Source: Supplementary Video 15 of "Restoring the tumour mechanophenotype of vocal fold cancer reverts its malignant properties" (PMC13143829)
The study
The authors compare patient-derived vocal fold cancer cell lines from an early (T1) and an advanced (T3) tumour with non-cancerous human keratinocytes (HaCaT), looking at cell adhesion, movement and responses to mechanical stimuli.

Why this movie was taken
It tests the role of laminin-binding integrins (adhesion receptors) in sparse cell clusters. Shown are T3 cells (UT-SCC-103) growing as colonies on plastic coated with collagen I and fibronectin. Function-blocking antibodies against integrins α3 (P1B5) and α6 (P5G10), 10 µg/ml, were added to the medium at 17 h; we take this to be 17 h into the recording, but the caption does not say so explicitly. Single panel, greyscale transmitted-light images without a fluorescent marker, Incucyte S3, ×20, one image every 60 min for 23 h (about 24 distinct images, each repeated in the file). No clock or scale bar is visible. Companion movies show the other two cell lines with the same treatment.

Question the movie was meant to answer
Do the shape, edges, cell–cell contacts or movement of the T3 cells differ before and after the antibodies are added, and if so how?

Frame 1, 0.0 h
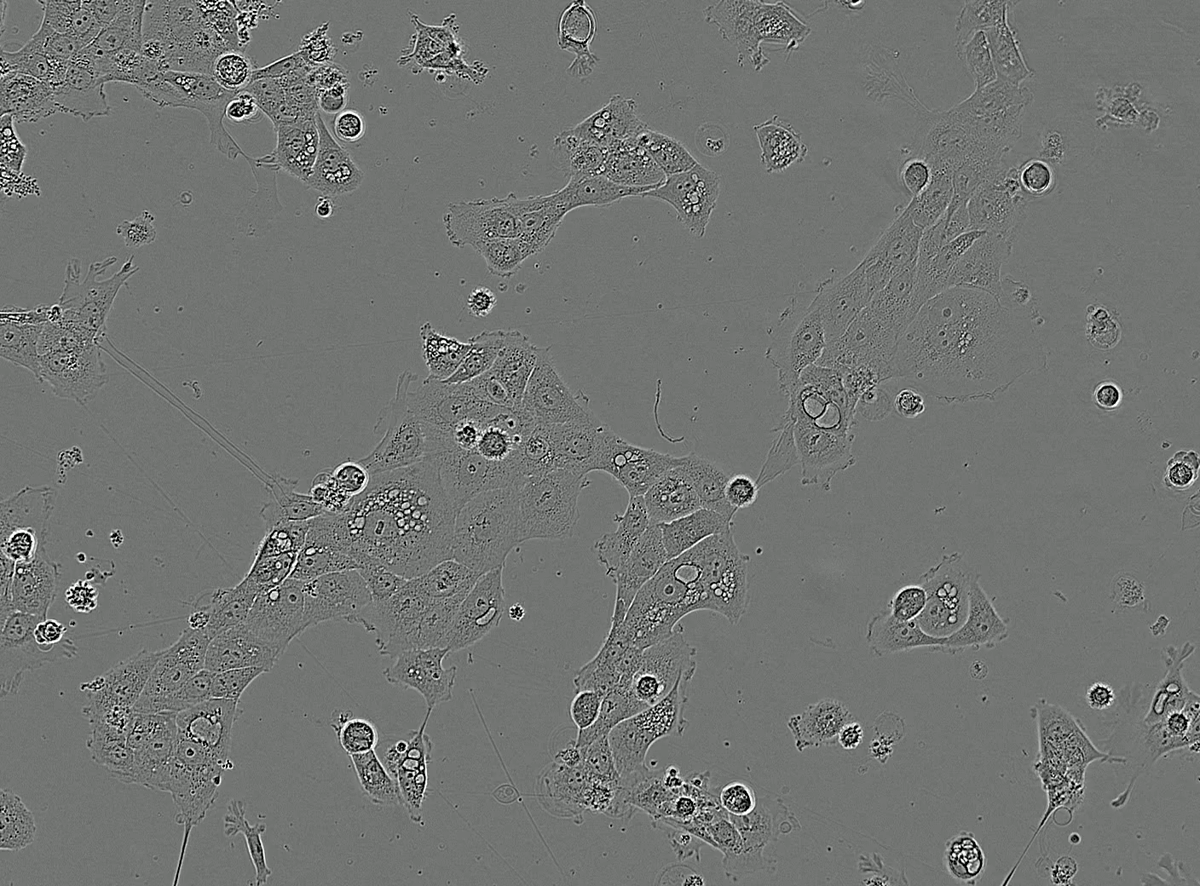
These T3 vocal fold cancer cells form an epithelial sheet broken into sparse colonies, held together by cell–cell junctions and to the dish by integrins. The coating supplies collagen I and fibronectin, typically bound by α2β1 and by α5β1 or αv integrins. Integrins α3β1 and α6β4 mainly bind laminins instead, notably laminin-332, which keratinocytes and many squamous carcinoma cells secrete beneath themselves; these cells probably do too, though laminin is invisible here. In other epithelia, α3β1 supports spreading and migration, while α6β4 builds stable hemidesmosomes. Blocking α3 and α6 therefore asks whether cell-made laminin shapes colony edges, cohesion and movement when other ligands remain available.

No antibody is present yet, so this is the baseline. Most colony cells are flat and well spread, implying firm adhesion, and stay joined in irregular, branching strands. Smooth concave edges spanning outlying cells suggest contractile tension between anchored points, whereas ragged margins and thin lamellae may be protruding or retracting; one frame cannot tell. Some junctions are sharp, others barely visible where cells are thin. The population is uneven: some cells are very large, several are heavily vacuolated, and refractile round cells could be dividing, loosely attached or dying. Blebbed, fragmented cells suggest some death before treatment, which matters when judging later damage.

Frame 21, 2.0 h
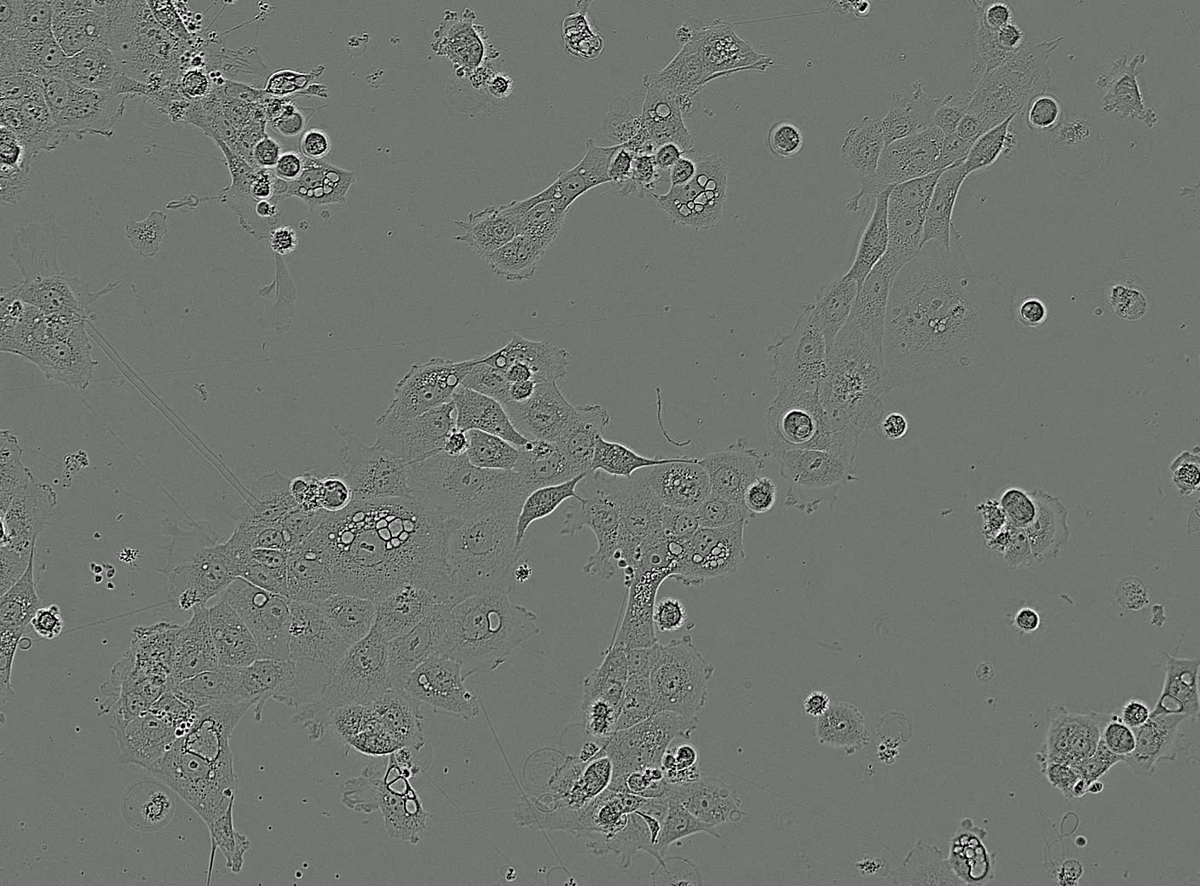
Even without antibody, the T3 colonies keep rebuilding: cells change neighbours and shape within an hour, so adhesion to dish and to each other is dynamic at baseline. Where an edge cell of the central colony was tethered to a vacuolated pair by a thin process, the tether is gone by 1 h. The edge cell pulls back and a pair cell spreads a broad lamella, suggesting that a strained contact released. By 2 h two compact spindle cells lie beside the central colony's concave edge, one reaching across to its side branch, while that branch narrows into a taut-looking strand. Probably contractility and protrusion compete here.

Contacts also form: in the upper colony a cell that was isolated at 0 h now appears joined to it. A rounded cell at the central colony's upper margin is replaced by a tight pair, consistent with division. A small spread cluster has contracted and blebbed, so some detachment or death precedes treatment.

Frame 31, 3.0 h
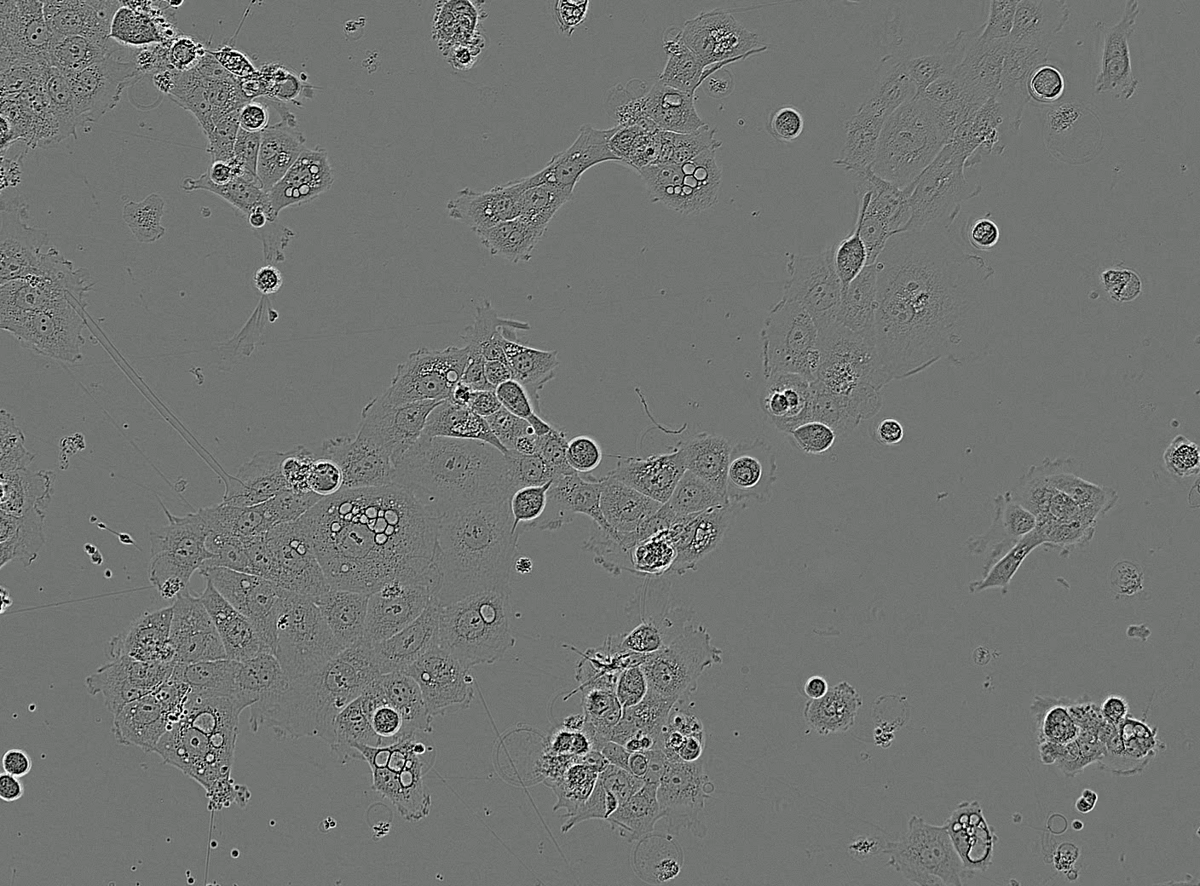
The strand narrowing between the central colony and its side branch has now broken, which supports the earlier reading that it was under tension. Its upper part has recoiled into a rounded, granular mass at the branch's lower margin, and a compact cell caps the lower group. Fine fibres left in the gap suggest membrane still held to the dish as the cell bodies pulled back. Contractility probably exceeded local adhesion, but hourly images cannot show whether a junction, a substrate contact or a dying cell failed first.

The spindle cell that reached across to the branch appears to have rounded up, trailing a thin fibre, while its neighbour shortens into a plump body tethered at both ends. Loss of spreading or early mitosis could explain either.

Spreading continues elsewhere: elongated cells in the upper-right colony flatten, and a compact cluster below it opens into a thin sheet, while the lower-right cluster contracts. Colonies therefore split and round up without any antibody.

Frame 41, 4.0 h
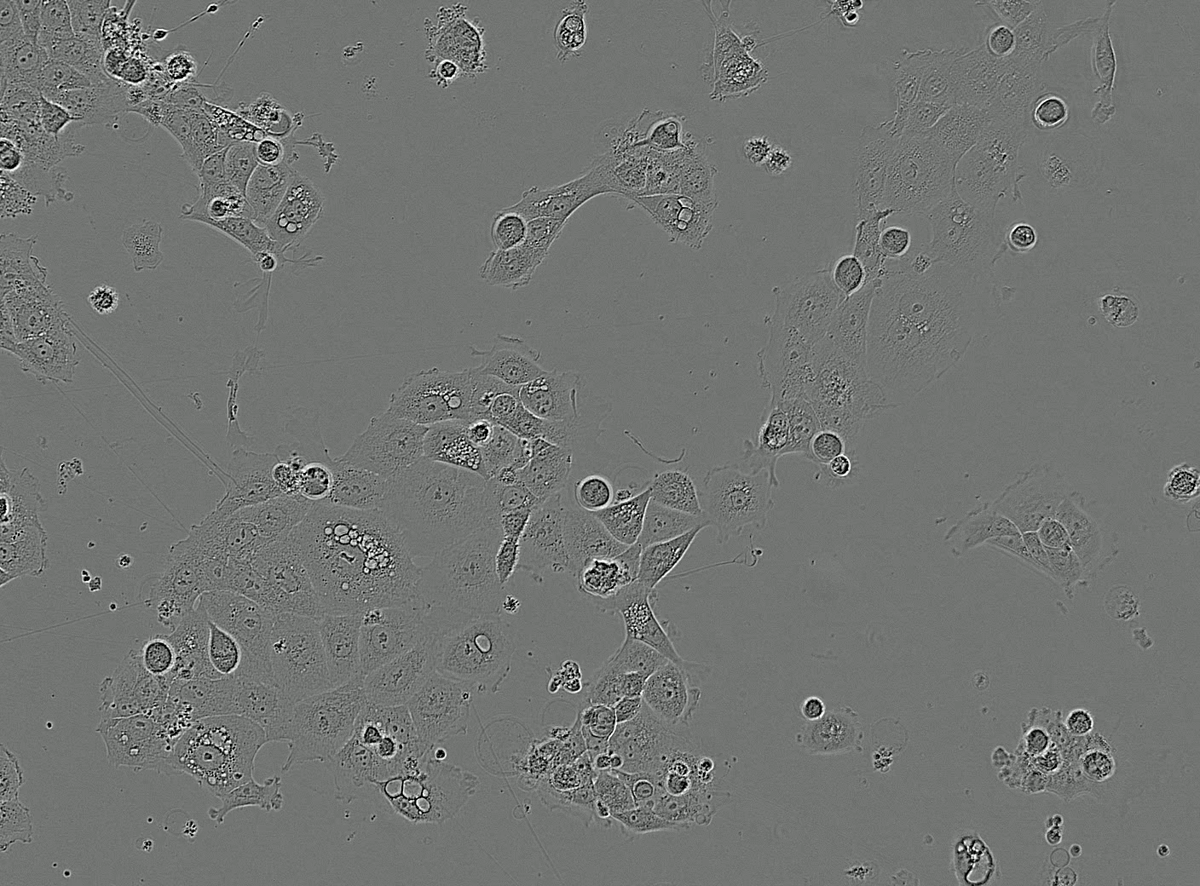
The side branch and the lower group have rejoined within an hour, so the break at 3 h was reversible and the failed attachment did not prevent new contact. A granular, vacuole-rich cell now spans the gap with concave, taut-looking sides. It may be the compact capping cell respread, or a vacuolated branch cell that moved down. A branch cell beside it has narrowed, leaving a thin fibre anchored behind, as expected when an edge retracts faster than its adhesions release.

Rounding is reversible too: the round cell at the branch's outer end now appears flat with a broad lamella, and the small right-hand cluster fans into thin sheets. The plump tethered cell has re-elongated along its neighbours, arguing against mitosis for that cell. The upper colony meanwhile seems to lose its top cell, and rounded cells appear at its far end and in the upper-right colony. Untreated colonies thus cycle between splitting and rejoining; lasting loss would be the stronger antibody signature.

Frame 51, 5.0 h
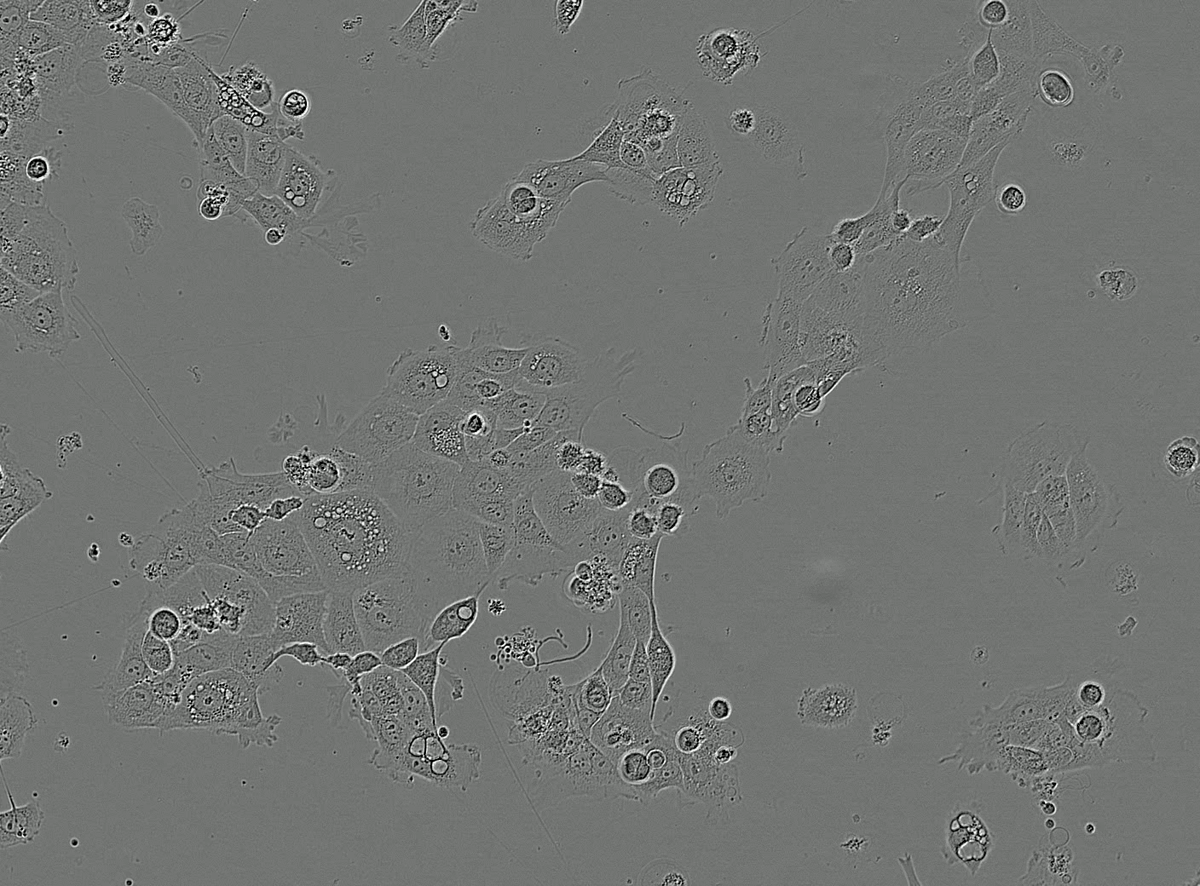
Several T3 cells switch from flat to compact within this hour, yet many stay linked, so contraction is running ahead of any loss of cell–cell contact. Along the central colony's lower margin, broad thin cells are replaced by a beaded row of dense bodies joined by narrow necks. One flat cell, recognisable by its single large vacuole, has become a spindle tethered at its ends. The sheet opens beside this row, leaving the lower vacuolated cells attached mainly through it. Increased actomyosin tension, weakened substrate adhesion, or both, could do this; I cannot separate them here.

Similar clusters of compact cells appear at the colony's right side and in the upper-right colony, where neighbours narrow around a curved gap. Some may be daughters of dividing cells, but the necks elsewhere argue for contraction. The repaired branch holds, now stretched into long parallel cells. If antibody arrives at 17 h, sudden retraction alone cannot be its signature.

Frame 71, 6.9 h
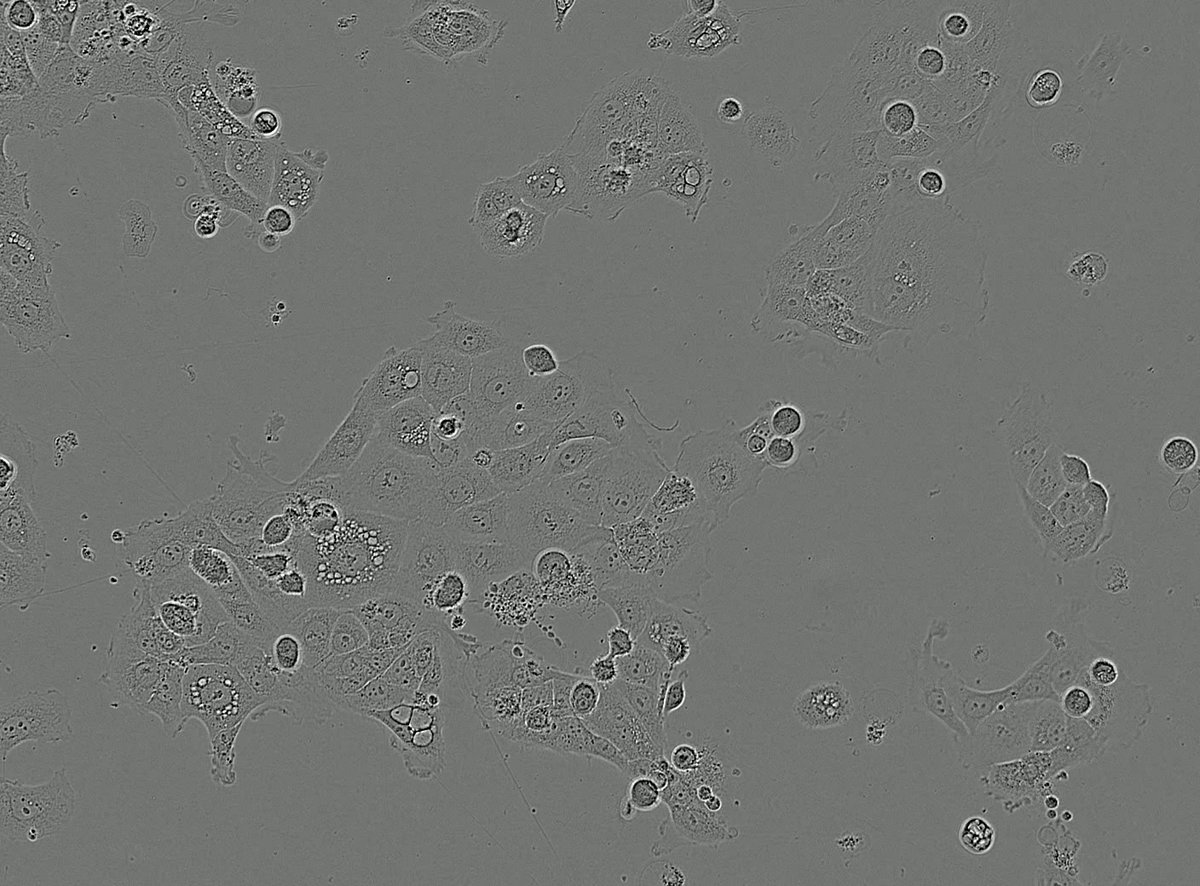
The T3 cells along the central colony's lower margin recover from the contraction seen at 5 h. The beaded row first pulls into fewer, rounder bodies by 5.9 h, then gives way by 6.9 h to flat, polygonal cells joining the vacuolated lower group back to the sheet. Respreading and renewed contact therefore take about an hour, suggesting a passing imbalance between tension and adhesion. The tethered spindle with the large vacuole seems not to recover: it rounds up on retraction fibres and stays round, through mitosis or loss of adhesion.

At the colony's right side, many compact cells are replaced by spread ones, though granular masses remain. By contrast, the upper-right colony loses its link to the central one: its lower end narrows to a strand at 5.9 h, then parts, leaving round cells beside the large flat cell. The small right-hand cluster meanwhile compacts. Colonies thus contract and spread asynchronously, which favours local control over a dish-wide disturbance.

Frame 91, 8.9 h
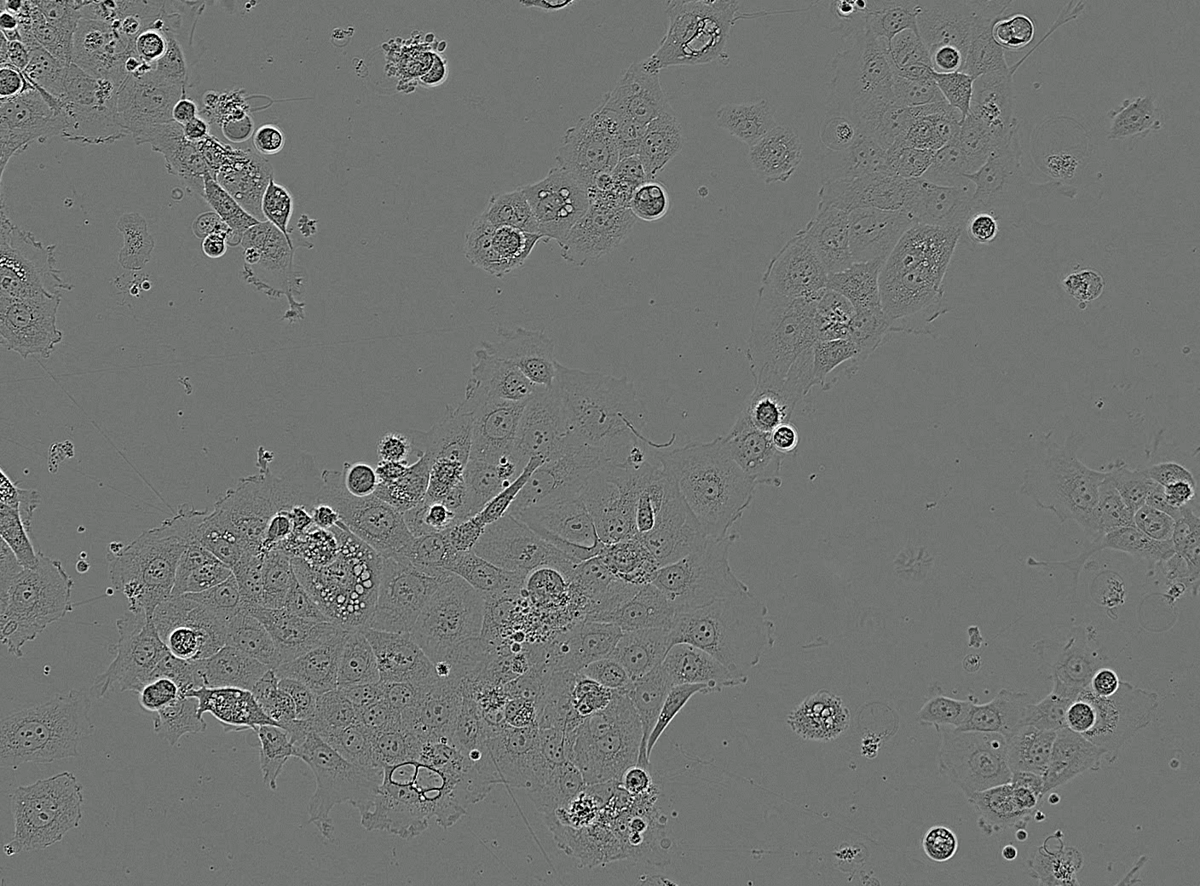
The T3 sheet is becoming more continuous, so spreading and new contact now outweigh contraction. The cleft between the side branch and the lower group fills with thin cells by 7.9 h and is gone by 8.9 h. The upper-right colony also extends a thin front toward the central colony and appears to rejoin it through the round cells, so that break was reversible as well.

Meanwhile, several cells on the central colony's upper margin round up by 7.9 h on retraction fibres. The outcomes differ: one cell inside the colony respreads as a spindle along the line of its fibre, one at the edge stays round, and another is probably the granular body now beside it. A round pair at the top is replaced by flat cells, consistent with daughters of a division. In other cells, retraction fibres keep mitotic cells anchored and guide respreading.

Not everything recovers: the large vacuolated cell at the lower left contracts between 7.9 and 8.9 h, and an isolated flat cell in the upper field is probably the blebbed cluster now seen there, suggesting antibody-independent death.

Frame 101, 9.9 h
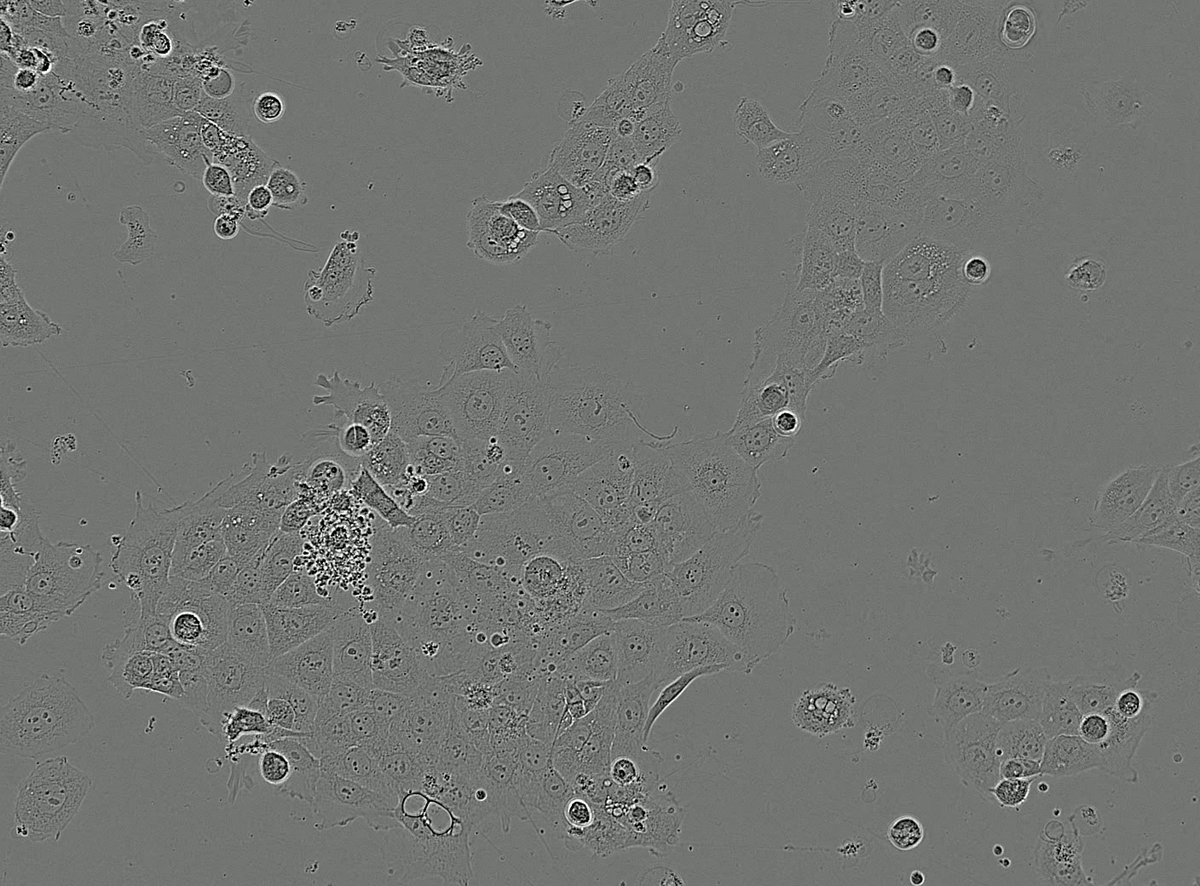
One T3 cell inside the colony appears to die while the sheet around it stays closed: the large vacuolated cell near the upper margin has collapsed within the hour into a dense mass of blebs or fragments. Its neighbours press against it without a visible gap. In other epithelia, neighbours seal beneath a dying cell as they extrude it; that may be starting here.

Blebbing is not always terminal, so I correct the last note: the isolated blebbed cluster in the upper field now puts out ragged protrusions, suggesting respreading rather than death. Elsewhere on the central colony, the granular cells at the upper edge give way to a fan-shaped lamella, and the spindle flattens into the sheet, while an edge cell near the contracted vacuolated cell rounds up on retraction fibres.

A cell at the tip of the upper-left colony has probably detached and spread alone nearby, leaving a thin fibre behind at the colony. Single-cell escape therefore also belongs to the untreated baseline.

